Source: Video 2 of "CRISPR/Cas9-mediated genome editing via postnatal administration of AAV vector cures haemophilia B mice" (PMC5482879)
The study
The authors use an AAV8 virus to carry the gene-editing enzyme SaCas9 and a guide RNA into the liver of mice, and test what editing the clotting factor IX gene (F9), or the gene for the anticoagulant antithrombin (Serpinc1), does to blood clotting.

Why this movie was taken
It is the haemophilia B mouse (lacking a large part of F9, exons 1-3) in a set of three; the others are a wild-type mouse and a haemophilia B mouse given the virus against the antithrombin gene. The caption mentions no treatment for this one. A testicular vein (at least 80 µm wide) in an anaesthetised mouse is filmed by resonance-scanning confocal microscopy after a 700 nm laser locally disrupts the endothelium. Injected markers: Rhodamine B-dextran (red), Hoechst 33342 (DNA, blue), Alexa 488-fibrinogen (green, used to measure fibrin formation). Single panel, scale bar 20 µm. No clock is printed; the frame interval and the moment of the laser pulse are not given.

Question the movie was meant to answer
What happens at the vessel wall after laser injury, and does the green fibrinogen signal change, where and how much?

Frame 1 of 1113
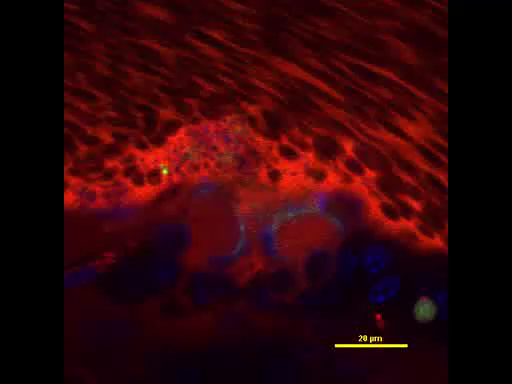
The blood in this testicular vein is flowing fast past a wall that already looks injured. Rhodamine B-dextran fills the plasma, and red cells exclude it, so they pass as dark streaks in the lumen. Near the wall, slower or lingering blood cells appear as distinct dark, rounded profiles. Hoechst marks nuclei in the wall and surrounding tissue.

Normally, endothelium keeps platelets and clotting factors quiet. When it is breached, platelets adhere to the exposed matrix, and tissue factor starts a little thrombin production. Factor IXa, with factor VIIIa, then amplifies this on platelet membranes, and thrombin turns fibrinogen into fibrin. This mouse lacks factor IX, so the test is whether platelets can gather while fibrin stays scarce.

A mound of tightly packed, very small dextran-excluding bodies, about 25 µm wide, sits on the wall; their size suggests aggregated platelets. Beneath it, two rounded, dextran-filled spaces bulge within the wall, probably where the laser opened it and plasma entered. Fibrinogen signal is sparse: one bright speck at the mound's edge, faint flecks inside, and thin pale rims around the spaces. Those rims could be early fibrin, trapped fibrinogen or autofluorescence of burned tissue. The pale round cell outside the vessel is not evidence of clotting.

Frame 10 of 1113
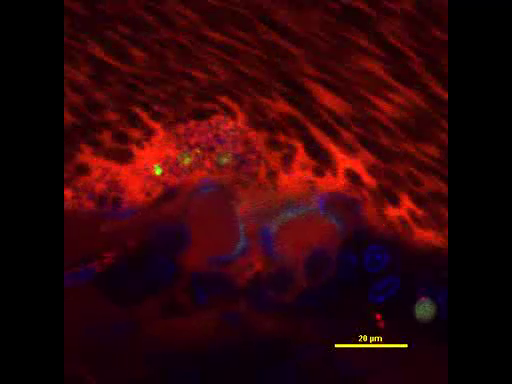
The platelet mound is now holding fibrinogen at a few separate points, while the rest of it stays almost unlabelled. The speck at its edge has grown and brightened, and two faint flecks inside have strengthened steadily into small clusters, each only 2-4 µm across. They have also shifted a micron or two in the same direction along the wall, so the packed platelets are probably still rearranging under flow.

Such patches could be fibrin made by a little tissue factor-driven thrombin, or fibrinogen bound to activated platelets through integrin αIIbβ3; this label cannot separate the two. Without factor IX, amplification should be weak, which fits signal confined to foci, but it is early.

The mound has barely grown, although more platelet-sized bodies now seem to line the wall beside it. Blood still streams past. The rims around the wall spaces have not brightened, which makes actively growing fibrin there less likely.

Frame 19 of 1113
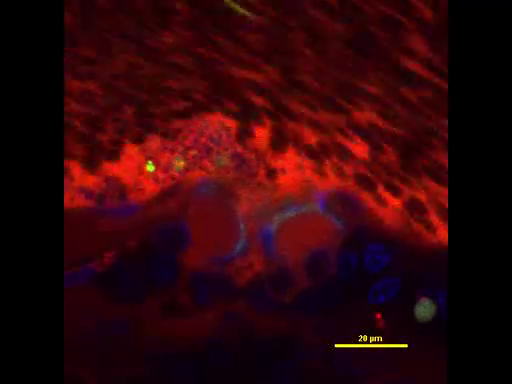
The platelet mound is being reshaped rather than covered in fibrin. The fibrinogen focus at its edge and the one next to it have both crept about 2 µm along the wall in the direction seen earlier, while the innermost has moved less than 1 µm. Unequal movement suggests that loosely held outer platelets slide under flow while those over the injury stay better anchored.

The inner foci have not kept strengthening: the innermost is dimmer, either because it is losing fibrinogen or because it is leaving the optical section. Only the edge focus stays bright, and no new patch has formed on the mound. That fits weak thrombin amplification without factor IX, though it does not prove it.

Two fibrinogen-bright bodies passed through the lumen, each without sticking. They are probably circulating fibrinogen-coated platelet clumps or dye aggregates; the mound's foci remained in place, so they need not be fragments of it. The vein remains open.

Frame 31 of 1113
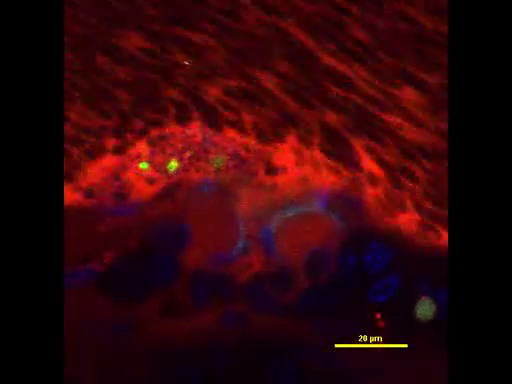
The middle of the mound's three fibrinogen foci has brightened sharply, so the dimming I noted there earlier was not lasting loss. The rise came within a few frames and then levelled off. That step suits a fibrinogen-coated platelet cluster rolling into the optical section, or fibrinogen caught all at once, better than steady fibrin polymerisation, though a short local burst of thrombin remains possible. The innermost focus is still faint.

The platelets are still shifting as a loosely bound mass. The edge and middle foci have moved almost 2 µm further along the wall, keeping their spacing, so the platelets between them probably travel together. The innermost focus has moved about 1 µm, again suggesting firmer anchorage over the injury. The mound now looks lower and more spread along the wall.

No fibrin mesh links the foci, and the rims in the wall are unchanged. Sparse fibrinogen still fits weak amplification without factor IX.

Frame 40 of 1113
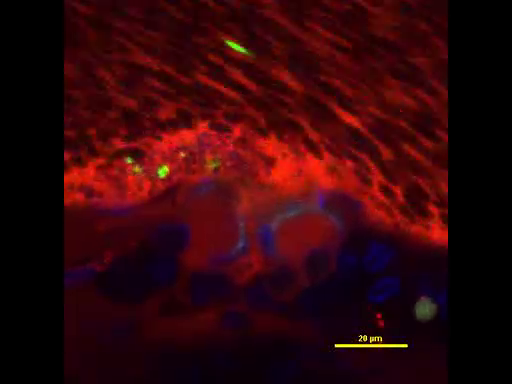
The platelet mound's downstream-or-upstream sense is still unclear, but its loosest margin is coming apart while the deeper platelets hold. The edge focus, until now the steadiest, has dimmed, and a second weak fibrinogen patch has appeared about 3 µm away on its lumen side. Its platelet cluster is probably breaking up or turning out of the optical section, rather than new fibrin forming there. A stable fibrin mesh would be expected to resist this.

The middle focus stays bright and has moved about 3 µm along the wall, against roughly 2 µm for the edge remnant and 1.5 µm for the innermost focus. The edge and middle foci no longer keep their spacing, so they are not one rigid raft as I suggested. A small fleck between the middle and innermost foci has also become clearer.

Fibrinogen-bright bodies and a Hoechst-positive cell, probably a leukocyte, sweep past without sticking; whether any bodies were shed from this mound cannot be told. Fibrinogen remains confined to dots, consistent with weak thrombin amplification.

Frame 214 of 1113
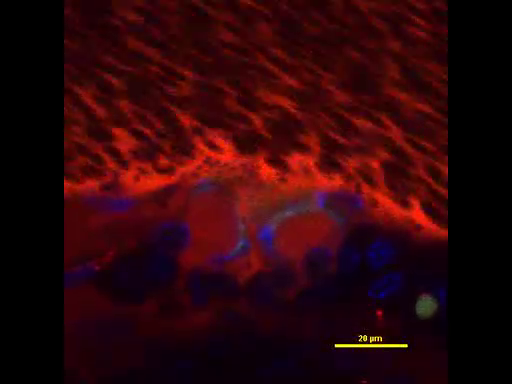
The platelet mound has come away in pieces, and every fibrinogen focus has been carried off along the wall. The broken-up edge focus left first, by about frame 53. Meanwhile a new focus brightened in the mound's lumen side, and the innermost focus, faint until then, intensified strongly between about frames 45 and 55. The middle and new foci vanished together near frame 70, probably as one detached clump. The innermost was indeed the best held: it crept about 19 µm over some 90 frames, staying bright while the platelets around it spread and flattened, and was gone by frame 137.

Brightening just before loss could be fibrin or fibrinogen gathering on activated platelets, or clusters turning into the section; either way it did not anchor them. Only a thin layer of small dextran-excluding bodies, about 15 µm wide and a few micrometres thick, remains, and red cells stream close to the wall. Nearby wall nuclei stay in view, so a focus shift does not explain the loss.

Fibrinogen-bright bodies still pass without sticking, and the wall rims are largely unchanged. Loss of a fibrin-poor plug could suggest weak thrombin generation without factor IX, but the wild-type mound of the same set also comes away, within about a dozen frames of its start, and loose platelets are normally shed after laser injury in other vessels too (PMC6899896). Shedding is therefore not evidence of the defect.

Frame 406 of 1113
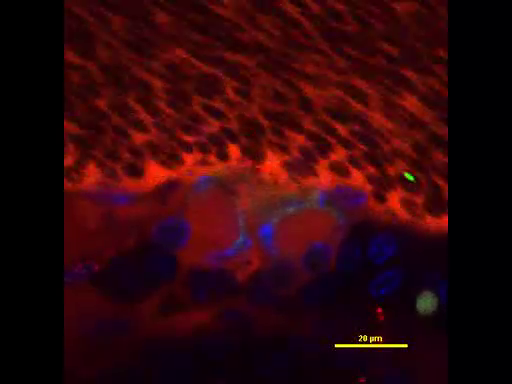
The injured wall is not rebuilding its platelet mound, but a weak fibrinogen haze is building in the layer over the wall spaces. The residual platelets look thinner and smoother, and red cells travel within a few micrometres of the surface. No discrete focus has returned, yet the haze is roughly 20% brighter than at frame 214 over both spaces, while dextran there is steady. Fibrinogen signal in the flowing plasma has risen by about 15% over the same frames, so much of the gain may be a general change in label or detection, and only a small part need be local fibrin. That still fits poor amplification without factor IX, although weakened platelet adhesion or fading of the injury stimulus could contribute.

A Hoechst-positive cell, probably a leukocyte, entered upstream and passed the injury without stopping, at about 2 µm per frame on average, slowing at times to less than half of that while red cells streaked past. It was probably rolling on endothelium just outside the optical section; free flow would carry it faster. It moved the same way as the earlier foci, so the platelets had slid downstream. Fibrinogen-bright bodies still pass without being captured. The dextran-filled spaces have not clearly enlarged, and their rims show no sustained gain, so the haze is not simply a brighter view of the whole wall.

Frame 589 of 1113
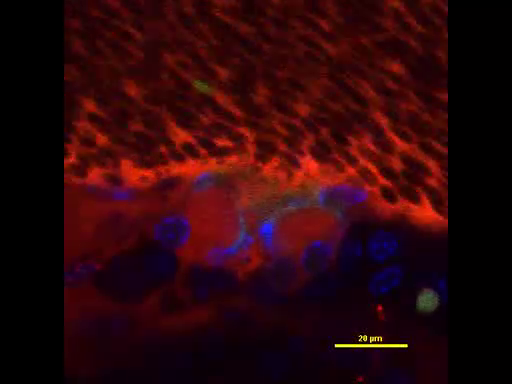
The injured wall stays open, and the fibrinogen haze in the layer over the wall spaces keeps strengthening slowly. Since frame 406 it has gained roughly 15-20%, against about 8% in the flowing plasma, with dextran in the layer nearly unchanged and no sustained gain in the rims. That difference suggests slow local retention of fibrinogen, perhaps a little fibrin made by tissue factor-driven thrombin, but it is small and the label cannot tell fibrin from trapped fibrinogen. No platelet mound has re-formed and no discrete focus has returned; another fibrinogen-bright body passes without being caught.

A weak Hoechst-positive body beside the layer came into view in bouts, together with changes in the wall nuclei, while red cells streaked by. It is therefore probably a cell held on or near the wall just outside the section, brought in as the tissue moves through focus: an adherent leukocyte or an endothelial nucleus.

Red cells also streak less than in the first frames, their dark profiles shorter and rounder, so flow along this wall is probably slowing. The dextran-filled spaces have kept their size, and there is no sign of renewed bleeding, though leakage outside this section would be missed. Sparse fibrinogen still fits poor thrombin amplification without factor IX, but the injury stimulus may simply have faded.

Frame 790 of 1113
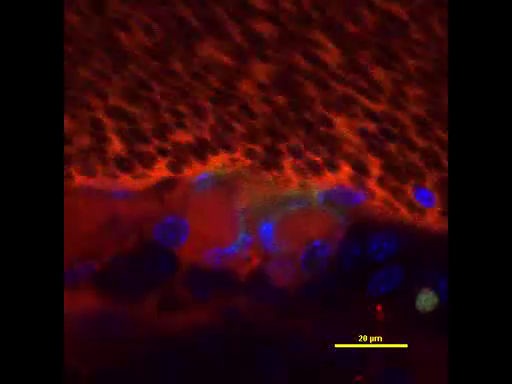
One cell beneath the injury has probably lost its barrier to plasma, while leukocytes roll over a wall that still builds no platelet mound. The rounded profile about 8 µm wide below one wall space, nearly dark until about frame 620, filled gradually with dextran between roughly frames 640 and 720 and has held it since, with weak Hoechst signal. The neighbouring dextran-filled space did not brighten then, so slow membrane failure, or plasma working into a new pocket, suits this better than a jump in focus, although a gradual depth drift cannot be excluded.

A Hoechst-positive leukocyte arrived on the upstream side near frame 713, paused by the wall there until about frame 731, then crossed the injury and left by frame 785, covering about 95 µm in some 55 frames. It slowed over the residual layer and then sped up. That suits rolling, with selectin bonds forming and breaking, and shows that the injured surface did not hold it. Another leukocyte now sits near the wall upstream.

The fibrinogen haze over the wall spaces has brightened by a further 15-20%, again with steady dextran and only about 8% gain in plasma, so slow local retention is likely, with a little fibrin possible. No discrete focus has formed. Red-cell streaks continue to shorten, fitting further slowing of flow.

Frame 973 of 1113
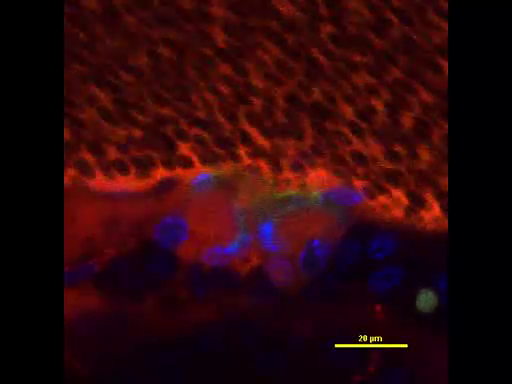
The injured wall still has no platelet mound and the vein remains open, but fibrinogen signal over one wall space now forms a thin bright line ending beside a wall nucleus. The line has been present since about frame 800, when the wall nuclei also changed and stayed changed, so a lasting small shift of the optical section probably revealed it. The haze around it has since gained about 10%, no more than the plasma, so further fibrin growth in this interval is not established. Dextran does not show the same line, which argues against plain plasma pooling. It is probably a narrow strip of fibrin or trapped fibrinogen under the blood-facing surface, far short of a clot.

The upstream leukocyte crossed the whole injury in about 14 frames, roughly 7 µm per frame, without arresting. A fibrinogen-bright body likewise passed within several micrometres of the layer and was gone a few frames later, so the surface is not capturing even nearby material. A weak Hoechst-positive body over the layer, close to the one noted at frame 589, probably marks the same cell just outside the section.

The cell below the wall space still holds dextran, fitting lasting membrane failure. Red-cell profiles are now rounder, with flow probably slower still. Faint fibrinogen despite slower flow fits missing factor IX, but the injury stimulus may also have faded.

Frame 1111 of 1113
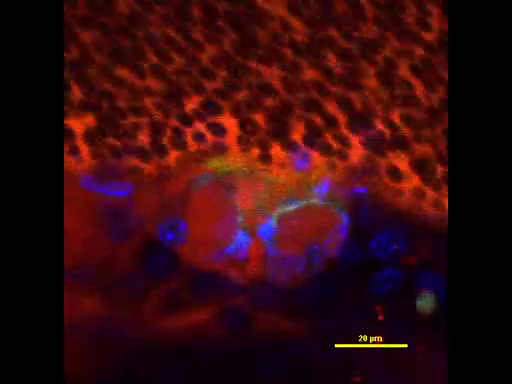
The injured wall stays open until the last few frames: red cells pass as rounded profiles, several fibrinogen-bright bodies go by uncaptured, and the thin fibrinogen line hardly changes. Then, from about frame 1107, the wall nuclei change together while the outside cell and main spaces stay recognisable, so the optical section has most likely moved rather than the vessel having reacted.

The new level resembles the one seen around frame 720, with the same nuclei and space outlines, and it shows a hazy, fibrinogen-tinged layer roughly 30-35 µm across capping both spaces. At frame 720 that layer was already there but about 20% dimmer, and at about frame 375, in a similar section, dimmer again, while its dextran was nearly the same. The cap is therefore a slow accumulation, not only a hidden deposit suddenly exposed. It is probably residual platelets with trapped fibrinogen or a little fibrin; part of the gain follows the rising plasma signal. It stays faint and the vein stays open, consistent with poor amplification without factor IX.

A Hoechst-positive body sits on the layer's lumen side, where a weak one recurred whenever the section moved this way, supporting one stationary cell, probably an adherent leukocyte. One space's brighter rim includes Hoechst-channel signal, favouring autofluorescence or damaged cells over pure fibrin. Dextran between the spaces may mark a plasma path, but new leakage cannot be inferred.

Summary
When endothelium is breached, platelets normally adhere to exposed matrix, and factor IXa with VIIIa amplifies thrombin so that fibrin forms at the injury. This mouse lacks functional factor IX. At frame 1 the wall already carried a platelet mound about 25 µm wide above two plasma-filled spaces. Fibrinogen gathered at three small foci, then at a fourth near frame 50, without forming a mesh.

The platelets slid downstream, the direction leukocytes later rolled, and left in pieces: the edge focus by about frame 53, the middle and fourth foci together near frame 70, and the innermost, by then very bright, by frame 137. A thin layer remained.

The vein then stayed open, with leukocytes rolling past and fibrinogen-bright bodies uncaptured. A faint fibrinogen haze over the wall spaces grew slowly throughout, and a thin line within it became visible near frame 800 when the section shifted. The cap at frame 1111 is the same layer, seen dimmer in a matching section near frame 720. Times are frame numbers only.

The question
Partly answered. After injury, platelets form a transient mound and the vein does not occlude. Fibrinogen signal changes in two ways. Bright foci a few micrometres across appear on the mound and are gone by frame 137. A diffuse layer over the wall spaces then brightens about 2- to 2.5-fold between frames 21 and 973, with steady dextran; plasma signal also rises about 1.7-fold, so the local excess is modest. "No fibrin" would be too strong.

In the wild-type movie the mound and its foci are also lost, within about a dozen frames, so shedding is not the defect. The contrast comes later: lasting, dense fibrinogen deposits grow in the injured wall from about frame 400 there, and from about frame 560 in the antithrombin-edited haemophilia B mouse, while this mouse shows only the faint haze. That fits poor late thrombin amplification without factor IX. It is one vessel per group, injuries and display settings may differ, the pulse and seconds are not given, and the label cannot separate fibrin from bound fibrinogen.

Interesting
1. The platelets slid with their foci still attached, the middle focus at about 0.4 µm per frame on average and faster before it left, and the innermost at 0.2. Foci brightened before detaching. Adhesion may fail before cohesion. The sliding is clear; the cause is uncertain, since wild-type platelets also leave. Label platelets and fibrin separately in repeated injuries.

2. Blood flow probably slowed: red-cell streaks shortened steadily from about 6 to 4 µm, but not in the antithrombin-edited mouse. Meanwhile the wall beside the injury moved about 5 µm toward the lumen by frame 720, and the pale cell outside 2-3 µm. Venous constriction, oedema, lower blood pressure or drift could contribute. The changes are clear; the biology is low confidence. Measure velocity, vein diameter and pressure together.

3. A cell beneath one wall space filled with dextran between about frames 640 and 720, before the main section shift, and neighbouring nuclei became more Hoechst-bright. Delayed membrane failure is possible, with moderate confidence; gradual depth drift is the alternative. Add an impermeant DNA dye and image several depths.

